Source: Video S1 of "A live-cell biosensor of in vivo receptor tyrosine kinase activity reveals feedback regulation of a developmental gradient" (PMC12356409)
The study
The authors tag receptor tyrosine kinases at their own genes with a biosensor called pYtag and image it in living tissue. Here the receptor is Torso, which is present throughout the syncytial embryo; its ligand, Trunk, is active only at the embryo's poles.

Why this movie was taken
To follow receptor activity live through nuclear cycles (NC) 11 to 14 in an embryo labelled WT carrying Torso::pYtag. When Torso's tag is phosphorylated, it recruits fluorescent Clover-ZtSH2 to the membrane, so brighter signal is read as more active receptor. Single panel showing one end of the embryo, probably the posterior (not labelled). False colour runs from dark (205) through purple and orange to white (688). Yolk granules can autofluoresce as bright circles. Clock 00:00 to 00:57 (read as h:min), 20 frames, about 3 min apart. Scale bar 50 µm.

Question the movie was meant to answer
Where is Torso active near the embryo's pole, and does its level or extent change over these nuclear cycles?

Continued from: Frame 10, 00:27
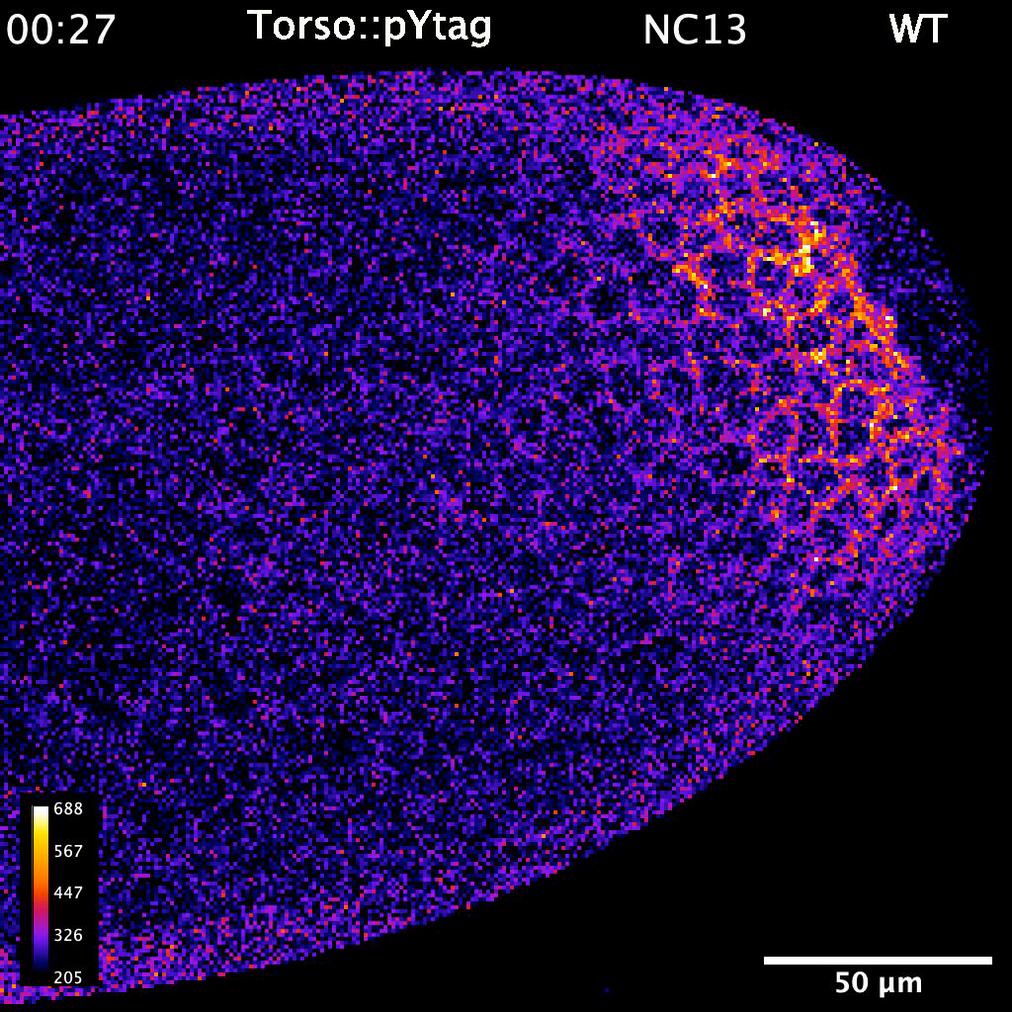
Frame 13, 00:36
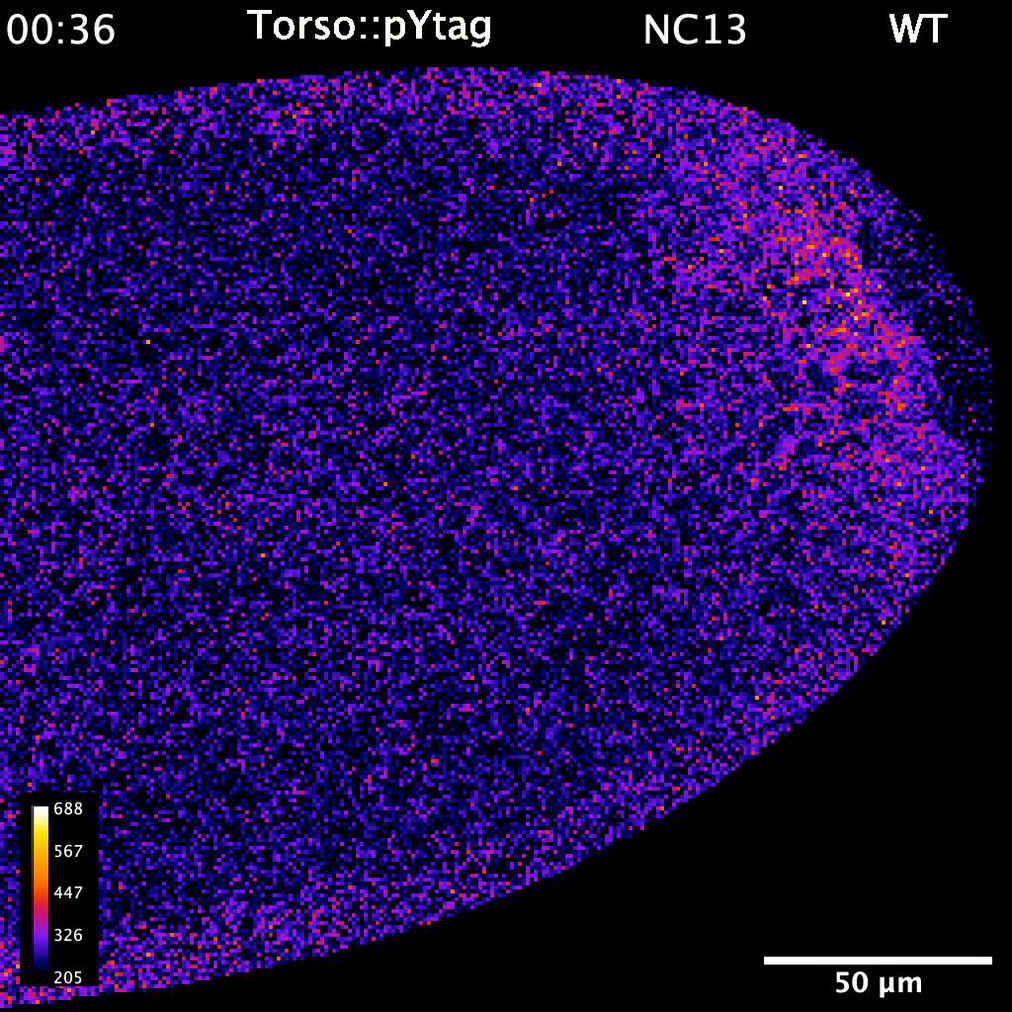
Active Torso is weakening across the polar cap as the NC13 membrane folds first join and then withdraw. At 00:30 the compartments share continuous, bright rims. By 00:33 the mesh is still recognisable nearer the pole but dimmer, and its trunk-side edges have faded. By 00:36 only broken rims and a faint, diffuse cap remain. This sequence matches the earlier cycles, so the nuclei are probably finishing mitosis, although none are marked.

Unfolding alone explains this dimming poorly. Averaged over the same polar area, signal above the trunk falls by about 40% from 00:30 to 00:36, whereas unfolding changed it by 20% or less in NC11 and NC12. Less active receptor is therefore plausible, perhaps through ligand depletion, receptor uptake or dephosphorylation. Shallower folds, a focal shift or bleaching could also contribute; the trunk does not dim, but it lies so near background that this says little about bleaching. Clear signal still reaches about 45 µm along the midline and 65–70 µm on one flank, while the opposite flank has nearly reached trunk level.

The space beside the tip remains sharply bordered and darker than the trunk cytoplasm. It therefore looks more like fluid between embryo and eggshell than pole cells filled with reporter-containing cytoplasm.

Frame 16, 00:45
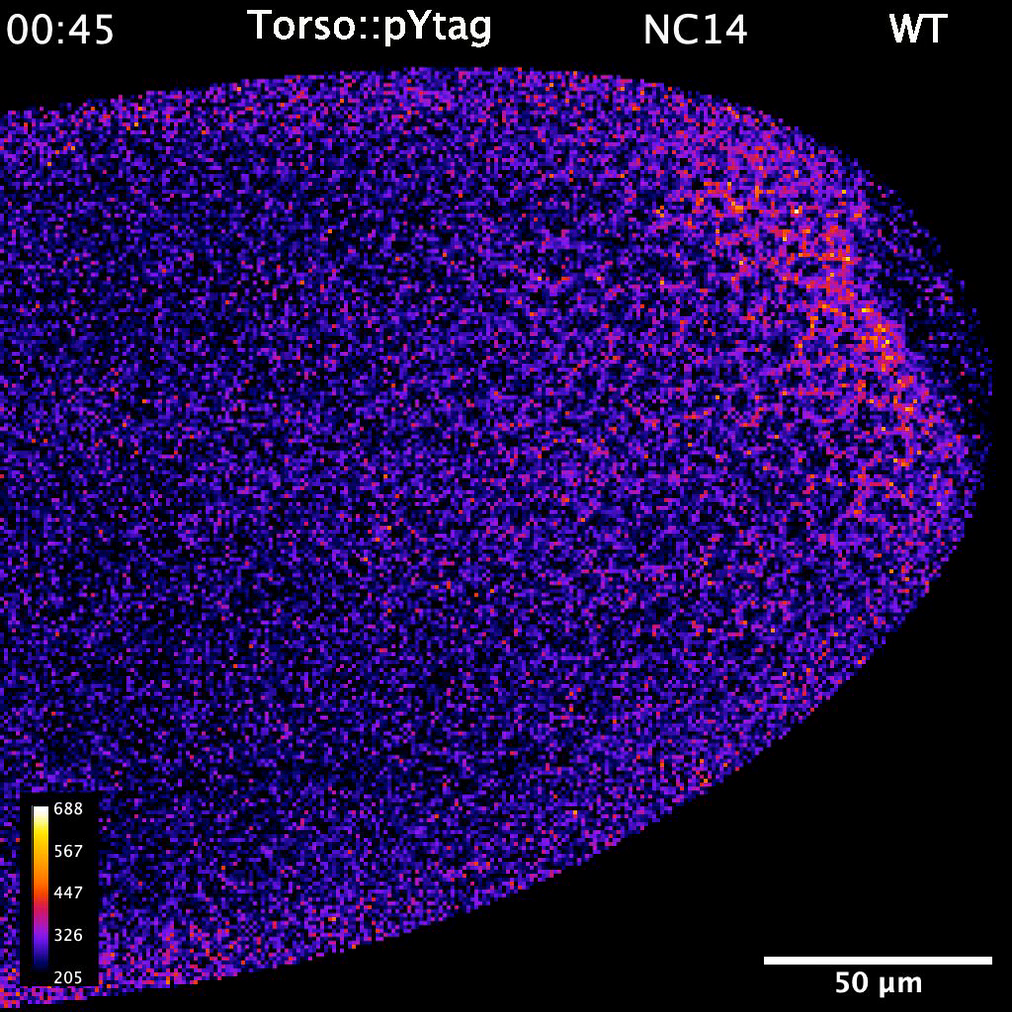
The embryo has entered NC14, and its polar membrane is folding around a denser array of nuclei, gathering active Torso into a fine mesh. At 00:39, still NC13, the cap is at its faintest and almost without rims. Signal recovers along the polar border by 00:42, when the label changes, and by 00:45 irregular rims enclose dark spaces roughly 6–8 µm across. These are smaller than the 8–11 µm compartments of NC13, as expected after another nuclear doubling, though noise makes the sizes approximate.

The rebound shows that part of the dimming in NC13 was reversible, so membrane unfolding or focus probably contributed to it, although real recovery of receptor activity is also possible. Rims nevertheless remain weaker than in NC11–12. Less active receptor could explain this, as could shallow, newly forming folds. Clear signal reaches about 45 µm along the midline and 70 µm on one flank, with a faint gradient to roughly 100–110 µm. A much fainter mesh of the same spacing continues past the cap, to about 130 µm from the pole. It could show weakly active membrane or unbound reporter in the cytoplasm around nuclei, so it is not good evidence that Trunk has spread.

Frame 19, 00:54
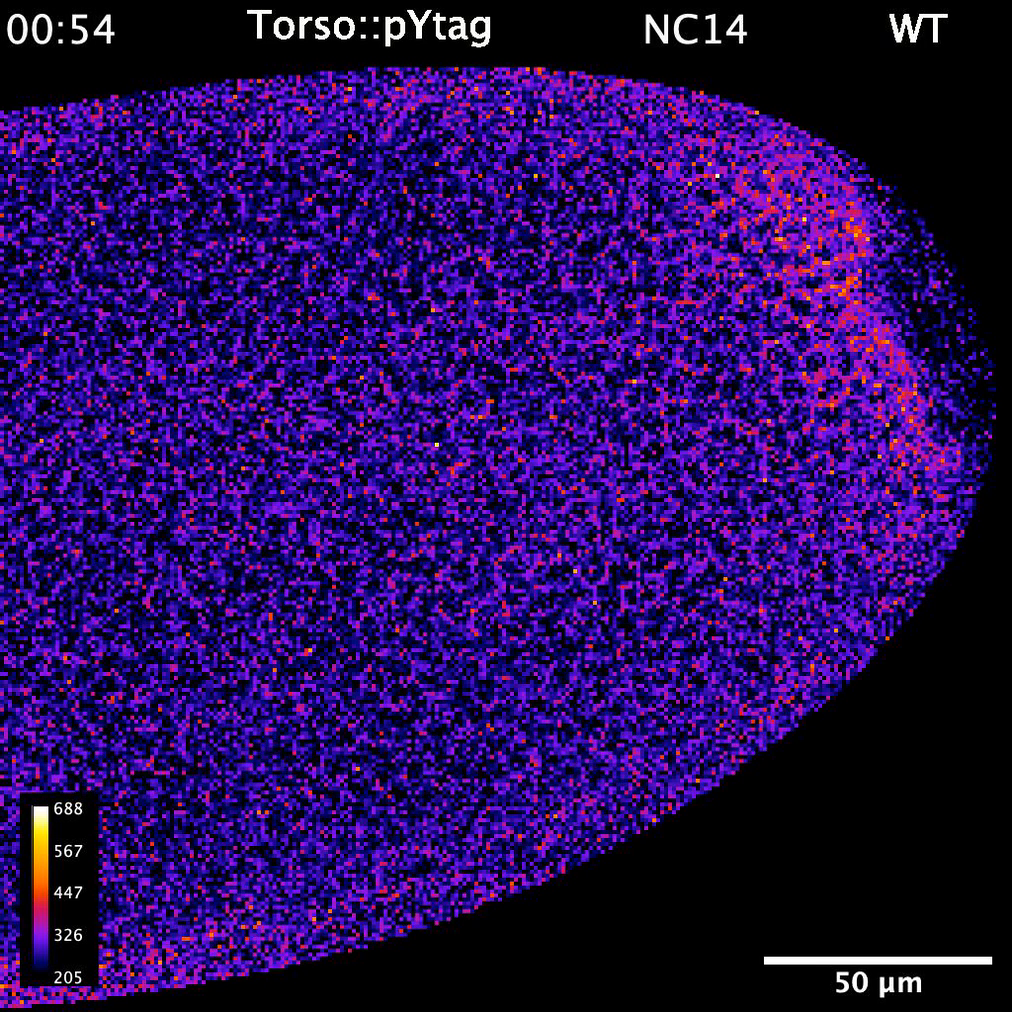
Torso remains active at the pole in NC14, but its zone stands out less from the trunk. Polar rims stay bright along the border through 00:48–00:51, then dim slightly by 00:54, while the trunk brightens. Clear activity still reaches roughly 30–40 µm along the midline and 65–70 µm on the brighter flank, so the zone has not expanded; the opposite flank is already close to trunk level.

The trunk meanwhile develops a faint, regular mesh. Its spacing of about 6–7 µm matches the compartments in the cap, and it strengthens steadily, first nearer the pole and then farther along the trunk. This shows the array of NC14 nuclei or forming cells extending well beyond the active zone. Because the trunk signal is low and nearly level, the mesh need not mean Torso activity: unbound reporter in the cytoplasm between nuclei could outline them, as could a little reporter at deepening furrows. The pole-first order could reflect the division wave that, in other work, sweeps inward from the ends, or a change of focus, rather than spreading ligand.

The fine folds do not dissolve as they did before earlier divisions, and the polar mesh is still clear. In other work, NC14 is a long interphase in which furrows deepen to about 30 µm and enclose each nucleus (PMC5786337), which fits a mesh that persists.

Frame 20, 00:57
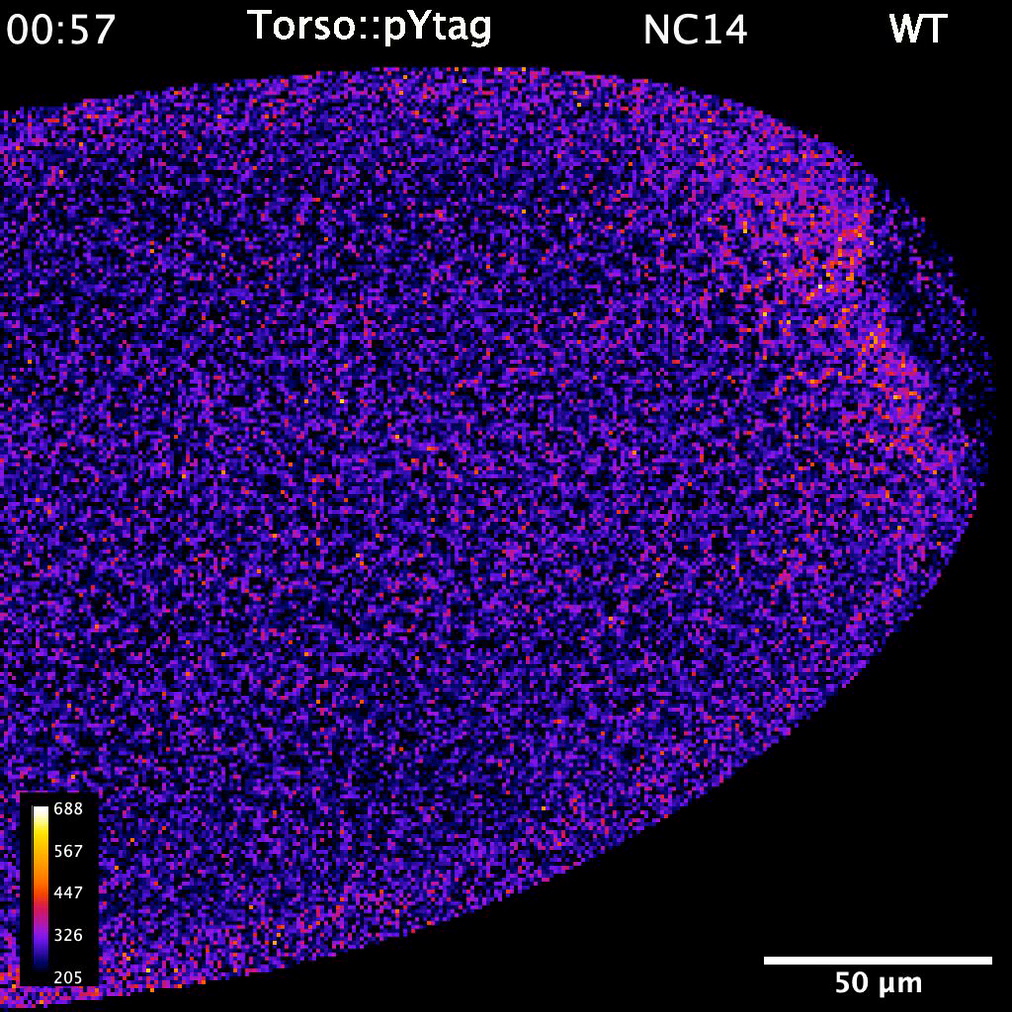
Torso stays active at the pole through this last interval of NC14, but recruited reporter stands out less: along the polar border its excess over the trunk has dropped by about a third since 00:51, as the cap dims slightly and the trunk brightens. It fades out about 30–40 µm along the midline and 65–70 µm on the brighter flank. The fine mesh now covers the whole visible trunk at the same 6–7 µm spacing and is the clearest so far. It carries almost no gradient from the pole, so it fits nuclei or forming cells outlined by a low, general level of reporter better than spreading Torso activity.

Across the movie, active Torso stays confined to one polar cap, as expected if local Trunk sets its position. Folding changes how sharply the cap is seen, but averaged signal never advances, and its weak outer margin retreats toward the pole. The cap ends weaker than in NC11–12, and the absence of a full recovery during NC14 makes a real decline in active receptor plausible. Ligand depletion, uptake or dephosphorylation could cause it, but bleaching, focus and furrow geometry cannot be separated from these here.

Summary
The syncytial embryo carries Torso throughout its single plasma membrane, but active Trunk, supplied only at the poles, should determine where the receptor is phosphorylated. The movie fits this: recruited reporter forms one polar cap, fading toward the trunk, from the first frame (NC11).

The membrane repeatedly gathers active receptor into folds and spreads it out again. A mesh appears at 00:06 and dissolves by 00:12. It returns as NC12 begins (00:15), smooths by 00:21–00:24, and re-forms with smaller compartments in NC13 (00:27–00:30). It then fades to the faintest cap at 00:39. A finer mesh partly restores the signal in NC14 (00:42–00:45) and persists to 00:57, while a faint mesh of the same 6–7 µm spacing emerges across the trunk. Shrinking compartments fit repeated nuclear doubling, though nuclei are unmarked.

Torso signal therefore persists through three transitions but ends weaker. Receptor uptake, dephosphorylation or ligand depletion could explain this, as could bleaching or focus.

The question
The movie answers this partly. Location is clear at this one pole: 00:00, 00:12 and 00:24 show a graded cap beside a trunk near background.

Level appears to fall, mainly in NC13. Across the smooth stages, average signal above the trunk is similar at 00:12 and 00:24 on the midline and brighter flank, then drops by more than half at 00:36. NC14 recovers only partly.

Reach does not grow. Averaged along the midline, signal above the trunk extends about 120 µm at 00:00, 80 µm at 00:24 and 30 µm at 00:57. A weaker gradient would drop below visibility closer to the pole, so this need not mean Trunk's range narrowed.

The study's companion movie, of an embryo labelled *ksr* RNAi, is informative. KSR helps Raf activate MEK and hence ERK (PMC5583734). There the cap stays bright into NC14, with similar display range and frame interval. That makes simple bleaching a less likely sole cause here and suggests that ERK signalling feeds back to lower Torso activity. With one embryo of each kind, and no membrane or total-receptor control, differences in focus, pole or reporter level remain possible.

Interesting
1. The cap becomes lopsided. At 00:00 the dimmer flank carries about 80% of the signal of the brighter one, but under 20% by 00:36 and at 00:57. Torso activity may decline unevenly around the pole, or the surface may tilt out of focus. The asymmetry is clear; its cause is uncertain. Imaging whole embryos of known orientation with a membrane marker would test this.

2. Outlying rims at about 100–120 µm become visible when folds form (00:06, 00:15), yet average signal there does not rise; it declines from 00:00 through NC13. Folding therefore concentrates weak activity rather than revealing pulses of phosphorylation. I am fairly confident. Why the margin weakens is open. Normalising to membrane and total Torso, and repeating without Trunk, would help.

3. The trunk mesh of NC14 appears nearest the pole first and covers the visible trunk by 00:57. The *ksr* RNAi embryo shows one too, late in NC14. Unbound reporter between nuclei is the simplest explanation; weak, Trunk-independent Torso activity at deepening furrows is possible. I have low confidence in either. Imaging the reporter without the Torso tag, with a nuclear marker, would distinguish them.

